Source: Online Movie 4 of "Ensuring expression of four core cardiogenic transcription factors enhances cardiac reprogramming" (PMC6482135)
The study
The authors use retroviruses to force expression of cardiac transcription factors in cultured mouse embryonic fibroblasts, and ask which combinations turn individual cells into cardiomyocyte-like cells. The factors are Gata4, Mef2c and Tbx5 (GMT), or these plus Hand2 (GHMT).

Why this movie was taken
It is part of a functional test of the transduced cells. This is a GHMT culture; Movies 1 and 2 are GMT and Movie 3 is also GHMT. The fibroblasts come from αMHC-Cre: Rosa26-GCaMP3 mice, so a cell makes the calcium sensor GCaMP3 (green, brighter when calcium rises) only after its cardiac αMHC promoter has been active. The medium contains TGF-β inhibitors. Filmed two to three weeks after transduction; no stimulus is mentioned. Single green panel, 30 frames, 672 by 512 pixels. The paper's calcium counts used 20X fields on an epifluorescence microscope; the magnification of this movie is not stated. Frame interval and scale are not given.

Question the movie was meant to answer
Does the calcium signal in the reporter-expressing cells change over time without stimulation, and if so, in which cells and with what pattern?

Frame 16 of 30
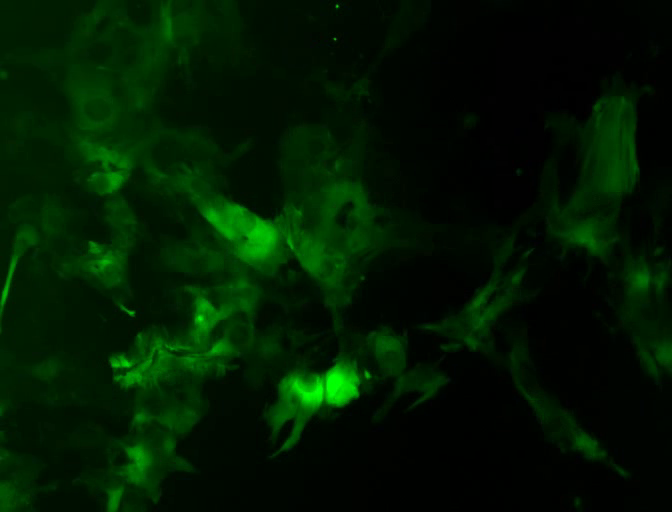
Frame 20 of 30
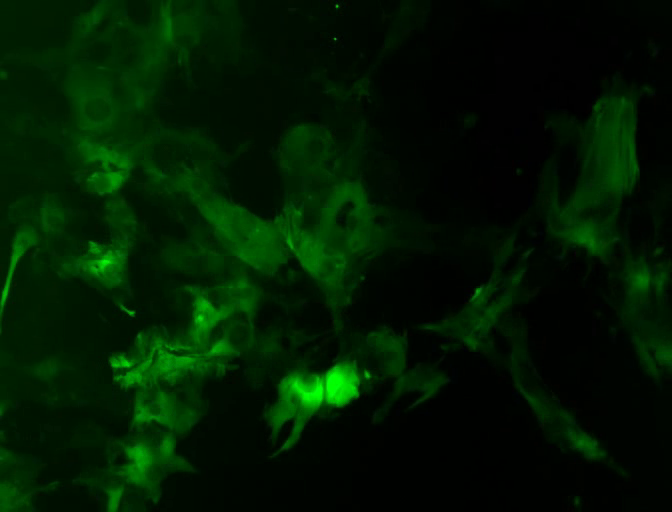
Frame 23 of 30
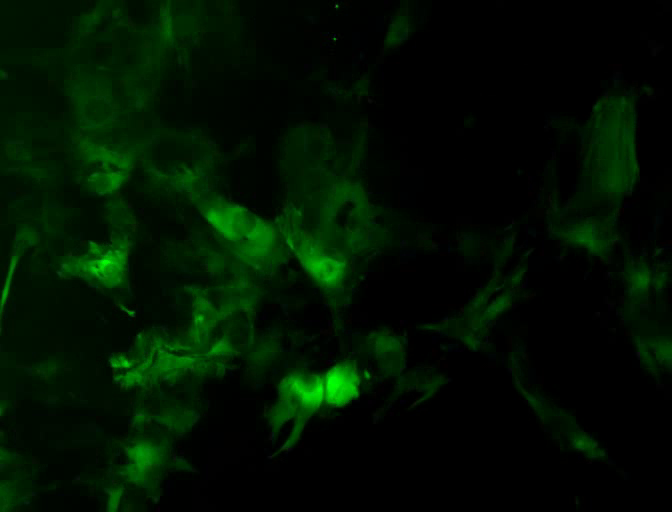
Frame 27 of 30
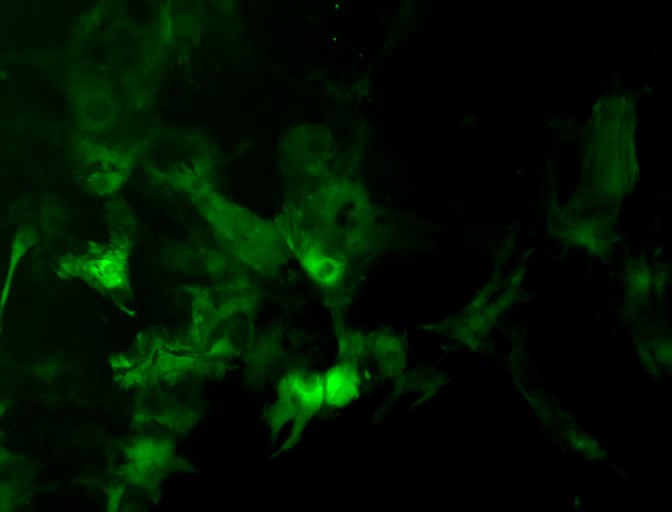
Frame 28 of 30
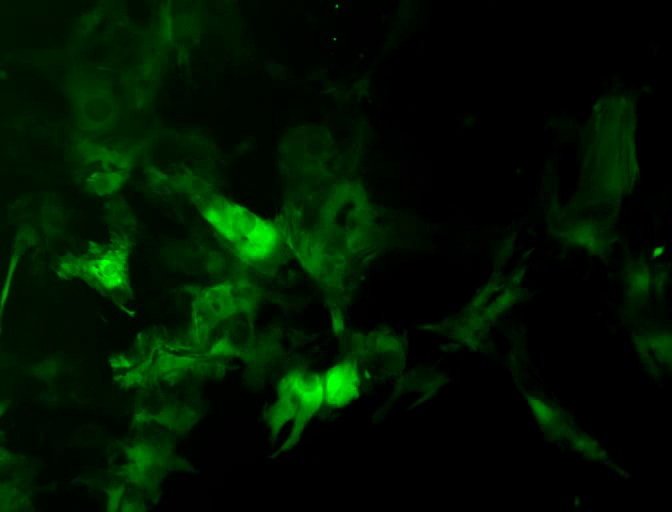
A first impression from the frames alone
The spindle's every-other-frame flashing, dropout and parity flip all fit one steady oscillator sampled stroboscopically. The spindle flashes at 13, 15 and 17, skips 19, rises weakly at 21, then flashes at 24, 26, 28 and 30, so it moves from odd to even frames. The notes treat these as two runs with a gap. A single steady rhythm of 8 cycles in 17 frames (about 2.1 frames) predicts peaks near 13, 15.1, 17.3, 19.4, 21.5, 23.6, 25.8, 27.9 and 30. The missing or weak beats are those whose peaks fall midway between frames. Faster aliases of this rate fit equally well. If so, this may be the most regular cell in the movie, its calcium transient lasts less than about half a frame interval, and the apparent failure is not biological. The fit is post hoc.

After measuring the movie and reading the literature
Flashing cell's apparent steady rhythm is not established
One reprogrammed heart-like cell flashes on every other frame, goes nearly quiet and restarts one frame out of step, but a single steady rhythm does not account for its early silence or the changing size and shape of its flashes.

The decisive tests, faster imaging and original timestamps, cannot be run here, so what causes this cell's pauses is untested. The claim below concerns one cell in one movie.

In this GHMT culture a long spindle-shaped cell, carrying a calcium sensor that requires prior cardiac promoter activity, flashes without a stated stimulus. The first reader's sequence is real. Seven full flashes occur, at frames 13, 15, 17, 24, 26, 28 and 30, with weak events at 19 and 21. The six flashes before frame 30 are each followed by a frame at baseline. The field does not move. The display darkens between frames 22 and 23 (gain 0.90, offset -6.7), far too little to create the flashes.

The claim of one steady rhythm is weaker. In its favour, within frames 13-30 a period near 2.1 frames separates bright from dark frames, and the fit explains R2 = 0.81. But two every-second-frame runs with any odd gap tested would also be separable, so the parity flip is weak evidence.

Three measurements go against it. First, in 12 of 12 early frames the spindle shows 13% or less of a full flash. Every separating frequency predicts two to six full flashes there, and no single frequency, aliases included, separates all 30 frames. The cell is therefore not one fixed rhythm throughout, and a pause near 19-22 is plausible too. Second, brightness does not follow the fitted phase: the highest late prediction is at 28, the smallest full flash, and 0.44 is predicted at 19 where 0.12 is seen. Third, the shape changes: 19 is upper part only, 21 lower part only, 28 mainly upper and 30 whole again. Neighbouring phases of one repeating wave should look alike.

The phase-ordering test is inconclusive. The spindle is smoother than typical random sequences but not significantly (p = 0.12). A near-regular Movie 1 cell gives p = 0.003, but against a laxer shuffle.

My reading, inferred, is intermittent firing with a slip and uneven spread of calcium (about 65%). A steady oscillator starting near frame 13 remains possible (about 15%). So does one missing frame at the display step (about 15%), which would restore parity; a slowly brightening cell is compatible with one lost frame but not clearly a long gap. A touching branched cell correlates at one tip, chosen after looking.

Full flashes drop to baseline within one frame, so transients are short compared with one to two frame intervals. "Less than half a frame" cannot be established without exposure and interval.

Figure 4E only counts flashing cells, and no rhythm was found in the passages or supplement read. Regular and irregular GCaMP3 transients in reprogrammed fibroblasts are already reported in PMC3660533. No other movie was scored for a parity flip.

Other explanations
A. One steady rhythm of about 2.1 frames that starts near frame 13 and is sampled stroboscopically: about 15%. For: R2 0.81 and separability in 13-30. Against: needs a silent-to-full onset; amplitude and shape do not follow phase; shuffling amplitudes within the same on/off frames fits as well (p = 0.77; a check, before the final display correction). Two every-second-frame runs with any odd gap tested (3-13) would be separable and even gaps from 4 to 12 would not, so the parity flip is weak evidence. As a rhythm running through the whole movie, it is excluded for a fixed period.
B. One acquisition frame missing at 22/23, so the cell kept odd parity: about 15%. For: gain and offset step exactly there; a slowly brightening cell, after correction, goes 106, 115, 130, 142, 160, a step of 15 at the gap after 9 before it, which is compatible with one lost frame. Against: the following steps are 12 and 18, so the step at the gap is not exceptional and a long gap is unlikely. It would not explain the weak 19/21 or silent 1-12.
C. Gating by the touching branched cell: about 4%. One tip correlates 0.55-0.59 with the spindle, above all 29 circular shifts, but it is 1 of 5 regions chosen after looking; the others give -0.22 to 0.42. That tip was bright at 2, 4 and 8 while the spindle was silent.
D. Noise, drift or compression artefact: about 1%. Flashes are about 40 times the largest between-flash residual.

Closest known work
Nearest: PMC3660533 (opened at matching passages): GCaMP3 in MEFs reprogrammed with Gata4/Tbx5/Mef2c plus other factors, showing flashing single cells with fast and regular, or slower and irregular, calcium transients, primary frequencies 0.31-0.89 Hz. Same: sensor, starting cell type, irregular spontaneous transients. Different: factors and calibrated time. Left as new: only the particular sequence of one GHMT cell (odd-frame run, weak partial events, even-frame run), which is a detail rather than a new kind of behaviour.
PMC5797104 (opened at passages): mechanically probed cardiomyocytes alternate runs of beats and quiescence by phase slips. Different: imposed probe, neonatal cardiomyocytes.
PMC6773847 (opened at passages): beat-rate variability in stem-cell-derived cardiomyocytes; not reprogrammed fibroblasts.
PMC4448827 (search result only): sampling and beating artefacts of periodic signals, general.
PMC3935923 (opened at passages): TGF-beta inhibition with a GCaMP reporter; no matching rhythm found there.
PMC4710702 and PMC6811548 (opened at search words): nothing matching.

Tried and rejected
Single-period fit to all frames: R2 0.62; the 13-30 fit extrapolated to frames 1-12 has RMS error 0.37 of a full flash. Controls for the phase-ordering test: a Movie 1 cell (0.204 against shuffled median 0.606, p = 0.003) and a Movie 3 cell (p = 0.03). These used plain shuffles, a laxer null than the non-adjacent one used for the spindle, so the p values are not directly comparable; the spindle was not run against plain shuffles. The ring-based gain over-corrected frames 23-30 and was replaced by pixel regression. A unimodal-phase script returned no output and is not used. Coupling to the branched cell was tested and left unresolved.

